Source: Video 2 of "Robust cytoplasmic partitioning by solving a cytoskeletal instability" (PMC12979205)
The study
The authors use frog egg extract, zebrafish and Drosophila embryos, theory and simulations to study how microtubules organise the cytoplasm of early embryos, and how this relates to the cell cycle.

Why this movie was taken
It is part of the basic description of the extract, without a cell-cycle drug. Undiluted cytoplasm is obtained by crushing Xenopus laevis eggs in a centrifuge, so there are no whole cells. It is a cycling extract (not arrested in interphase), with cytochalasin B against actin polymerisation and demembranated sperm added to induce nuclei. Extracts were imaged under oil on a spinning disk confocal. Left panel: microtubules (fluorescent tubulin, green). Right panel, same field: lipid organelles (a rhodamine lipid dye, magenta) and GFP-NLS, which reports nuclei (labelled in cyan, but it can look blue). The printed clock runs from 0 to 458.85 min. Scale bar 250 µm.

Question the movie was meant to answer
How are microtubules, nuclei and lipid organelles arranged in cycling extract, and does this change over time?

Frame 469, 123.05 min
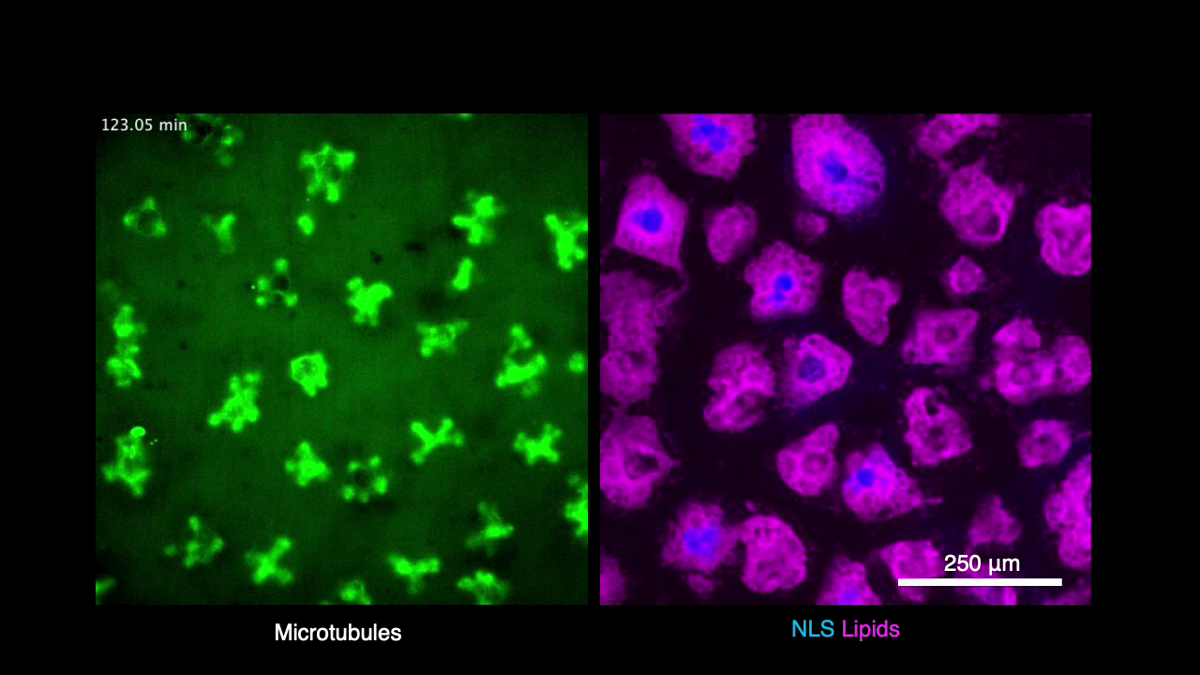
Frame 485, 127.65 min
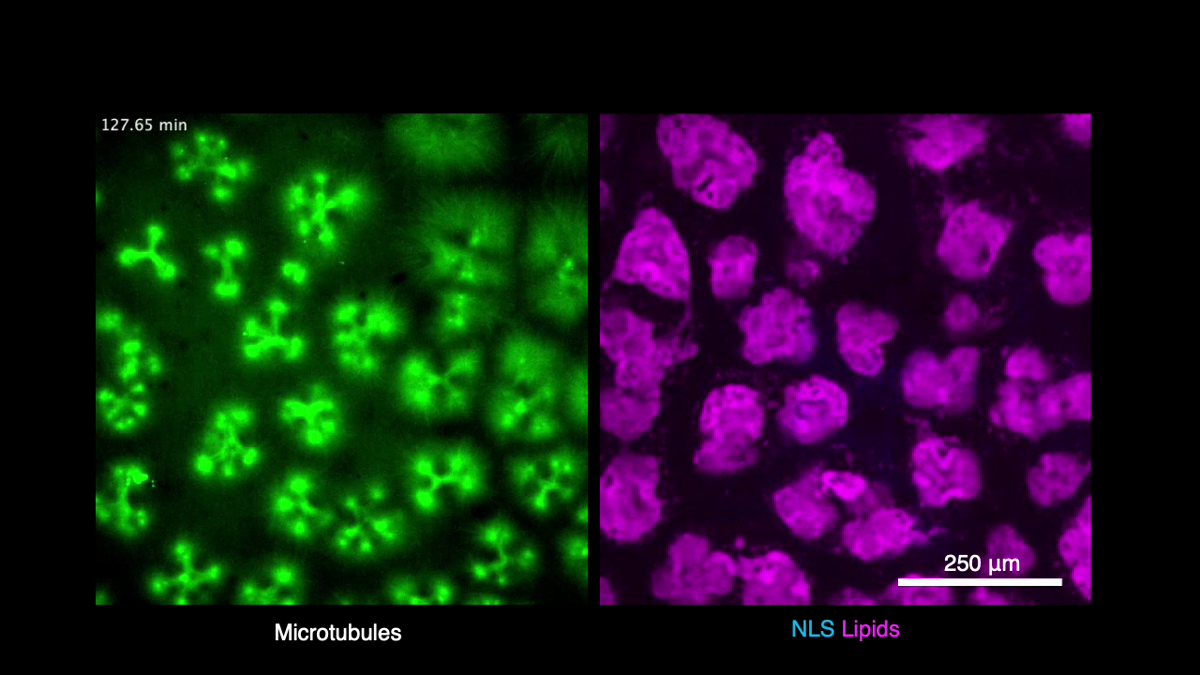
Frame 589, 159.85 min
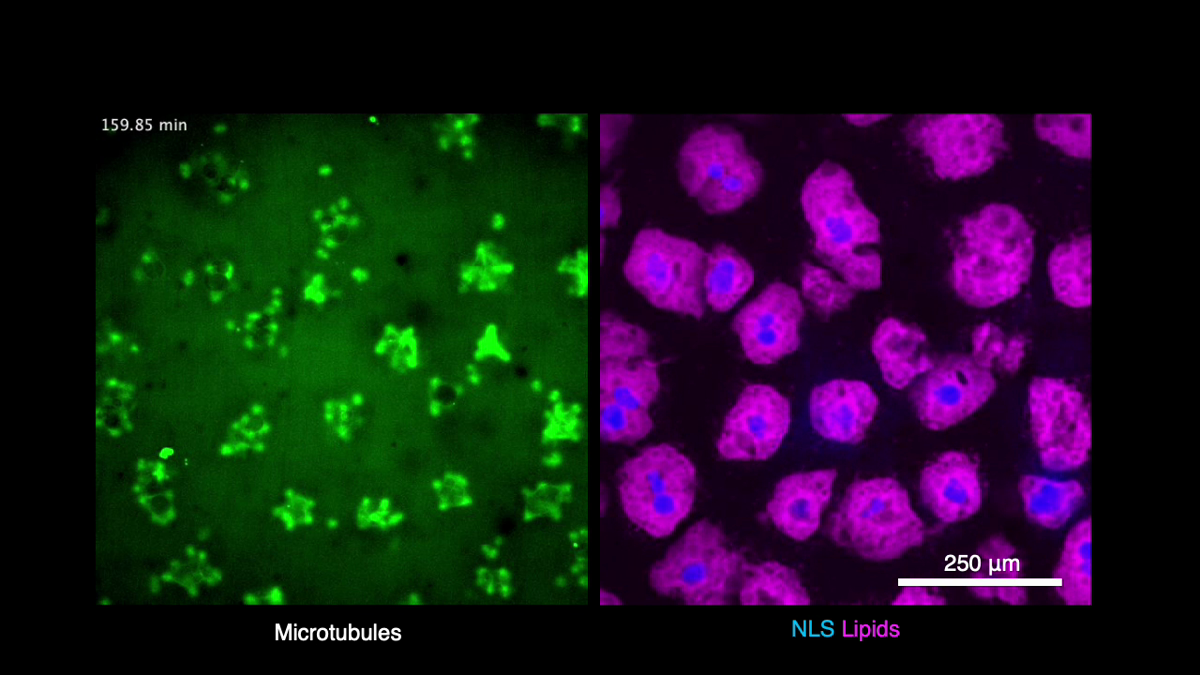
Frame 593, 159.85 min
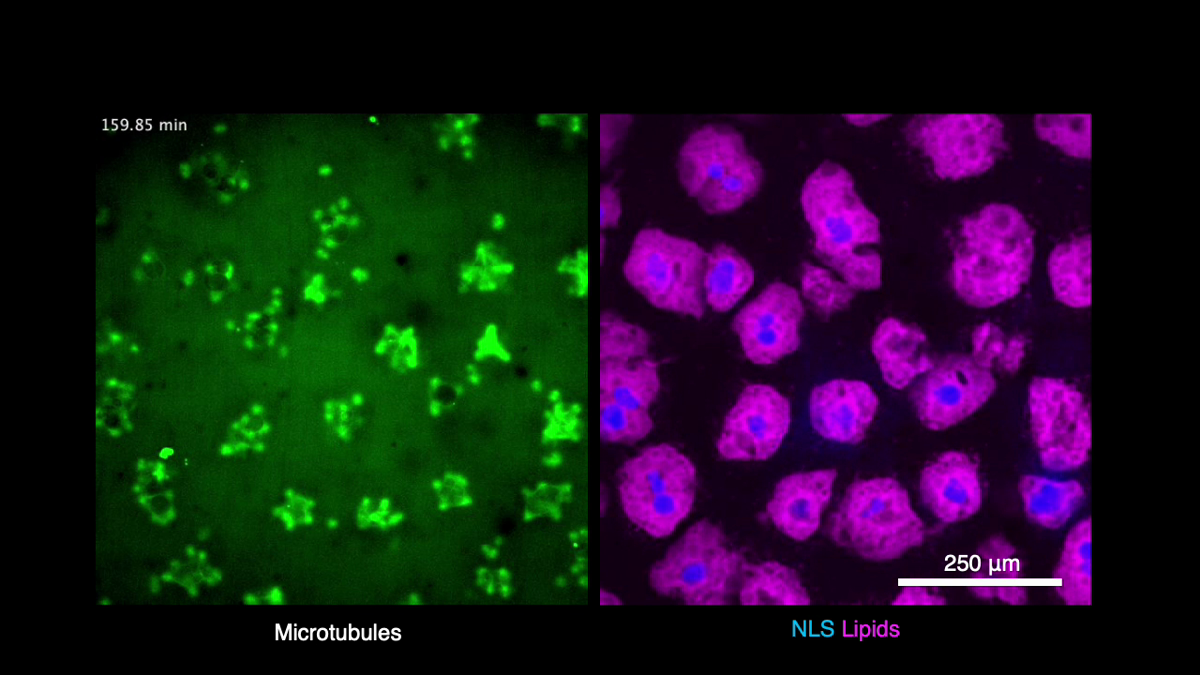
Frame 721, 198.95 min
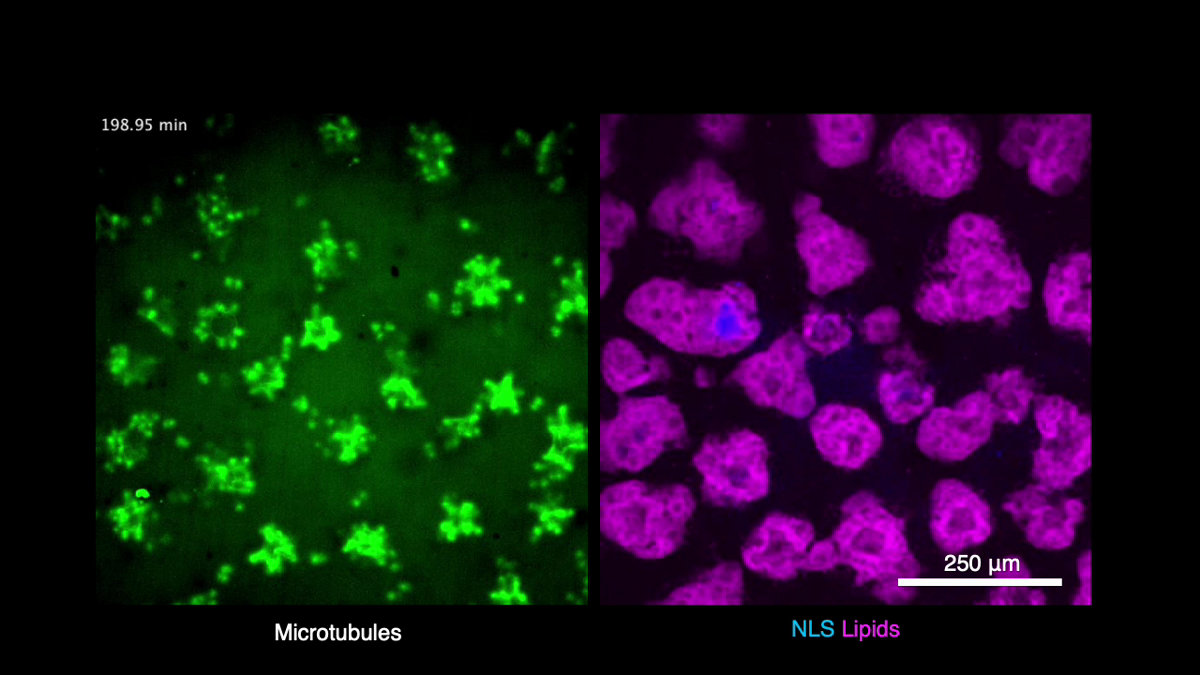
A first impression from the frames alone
Microtubule foci multiply inside compartments that do not divide. Seen: mitotic bodies go from mostly two to four poles at 82.80 min to many-armed stars at 198.95 min and crowded clusters at 249.55 min, while lipid masses stay at roughly 20–35 until they fragment. Established: centrosomes can duplicate in cycling extracts, and compartments in other egg extracts do divide over several rounds. Inference: here duplication is uncoupled from partition, perhaps because sister asters separate too weakly with actin blocked. This is the main departure from embryonic cleavage in this movie.

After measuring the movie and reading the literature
Microtubule spots multiply while compartment number stays flat
In this frog egg extract the microtubule-organising spots increase at every cell cycle (medians 26 to 250 in one central area over six cycles) while organelle-rich compartments stay near 20-26 until late, and after one mitosis the compartment count rose briefly and fell back, with one followed compartment seen to split and rejoin.

Not tested first: no centriole, DNA, actin or motor manipulation bears on this movie, and sisters were not tracked across the field. The mechanism is inference.

Embryos normally double their centrosomes and split their cytoplasm in step. In this extract the two come apart. Microtubule foci rise in 5 of 5 cycle steps in a central crop: medians 26, 37, 56, 87.5, 166 and 250. The whole-panel count also rises, but by as little as 1.1-1.3 in some cycles. Neither doubles cleanly; one plane, merged pairs and a dimming rim lower the counts. Organelle-rich masses stay near 20-28 through the fifth cycle and reach 31-36 only as they break up. The observation stands.

'Do not divide' is right for the net number but hides a step. After the mitosis at about 82 min, lipid masses go from 23-27 to 30-37 and back to 20-24 by frame 403, at 4 of 4 thresholds. The gain is 7-13 masses and smallest at the lowest threshold; some are small pieces that may fade. Microtubule territories halve in the same period. In the one compartment followed closely, a four-pole body gives two lipid masses with a seam and two nuclei, then one mass around one aster about 15 min later. Later mitoses show only shallow clefts, which equally fits sisters that never separate.

I favour, at about even odds, centrosome duplication followed by merging of sister asters whose boundary fails in interphase. Weak separation with blocked actin may contribute; cytochalasin-treated zebrafish embryos nevertheless keep partitioning. Some foci could be new sites, since the authors discuss centrosome formation and duplication in cycling extract.

In Video 9, the one other testable movie, masses fall from 103 to about 75 in interphase, then run 73-94 through later mitoses with a slow gain; a brief rise is clear once and weak once. In Video 14 centrosome asters multiply and spread out, seen by eye.

The paper cites this movie for compartments that 'divide over multiple cell cycles', and its lipid panel stops at 91 min, when clefts are open. It does report fusion by invasion and an oscillating compartment size. Its Fig. 2g, with area falling to about a third, speaks against a flat number; I could not resolve this. Fig. 5 and the supplementary notes were not opened. A review says compartments in a similar extract divide repeatedly. This is a new case of known processes, useful mainly as a caution on the 91-min panel.

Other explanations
1. Sisters separate too weakly, with actin blocked (first reader): 0.25. For: shallow clefts in later cycles; actomyosin helps aster separation in egg extract (PMC7759381, abstract). Against: lipids are cut after the second mitosis, and cytochalasin-treated zebrafish embryos keep partitioning over several cycles. May act together with the main reading. No actin-intact control exists among the movies opened.
2. A large share of foci are de novo or acentrosomal or are fragments: 0.15. For: factor 1.1-1.9 rather than 2; the authors say cycling extract can promote centrosome duplication and infer egg-derived centrosomes. Against: steps follow mitoses and foci sit at spindle poles.
3. Crowding of already-adjacent sperm compartments, with division in depth missed: 0.1. Single plane; splitting and rejoining was seen in plane only once.
4. Display or thresholds: under 0.05 for foci; higher, perhaps 0.15, for the size of the transient lipid rise, since it varies with threshold.

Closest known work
Nearest opened: PMC12979205 (source): aster invasion and compartment fusion in arrested extract, some invasions in cycling extract, centrosome asters that multiply. Left as new: the count showing foci rising with flat lipid-mass number in this movie, and one transient split.
PMC8465277 (review, opened): reports that Cheng & Ferrell 2019 saw compartments undergo multiple rounds of division; opposite net result. Primary paper not opened.
Abstracts only: PMC7759381 (aster separation forces), PMC6398482 (PLK4 and de novo microtubule centres), PMC5374399 (nuclei fusing in haploid fly embryos).
Centrosome duplication without division in cleavage-blocked embryos: recalled, not checked.

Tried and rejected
Raw foci counts in mitosis (bright texture); watershed tiles as absolute numbers (over-segmented); NLS objects (21-38, fused nuclei not resolved); Videos 5, 6, 10 as controls (arrested, inhibitor or bead conditions); Video 14 sparse sperm slide (too short to count). Not run: counting poles per body and tracking sisters across the field.

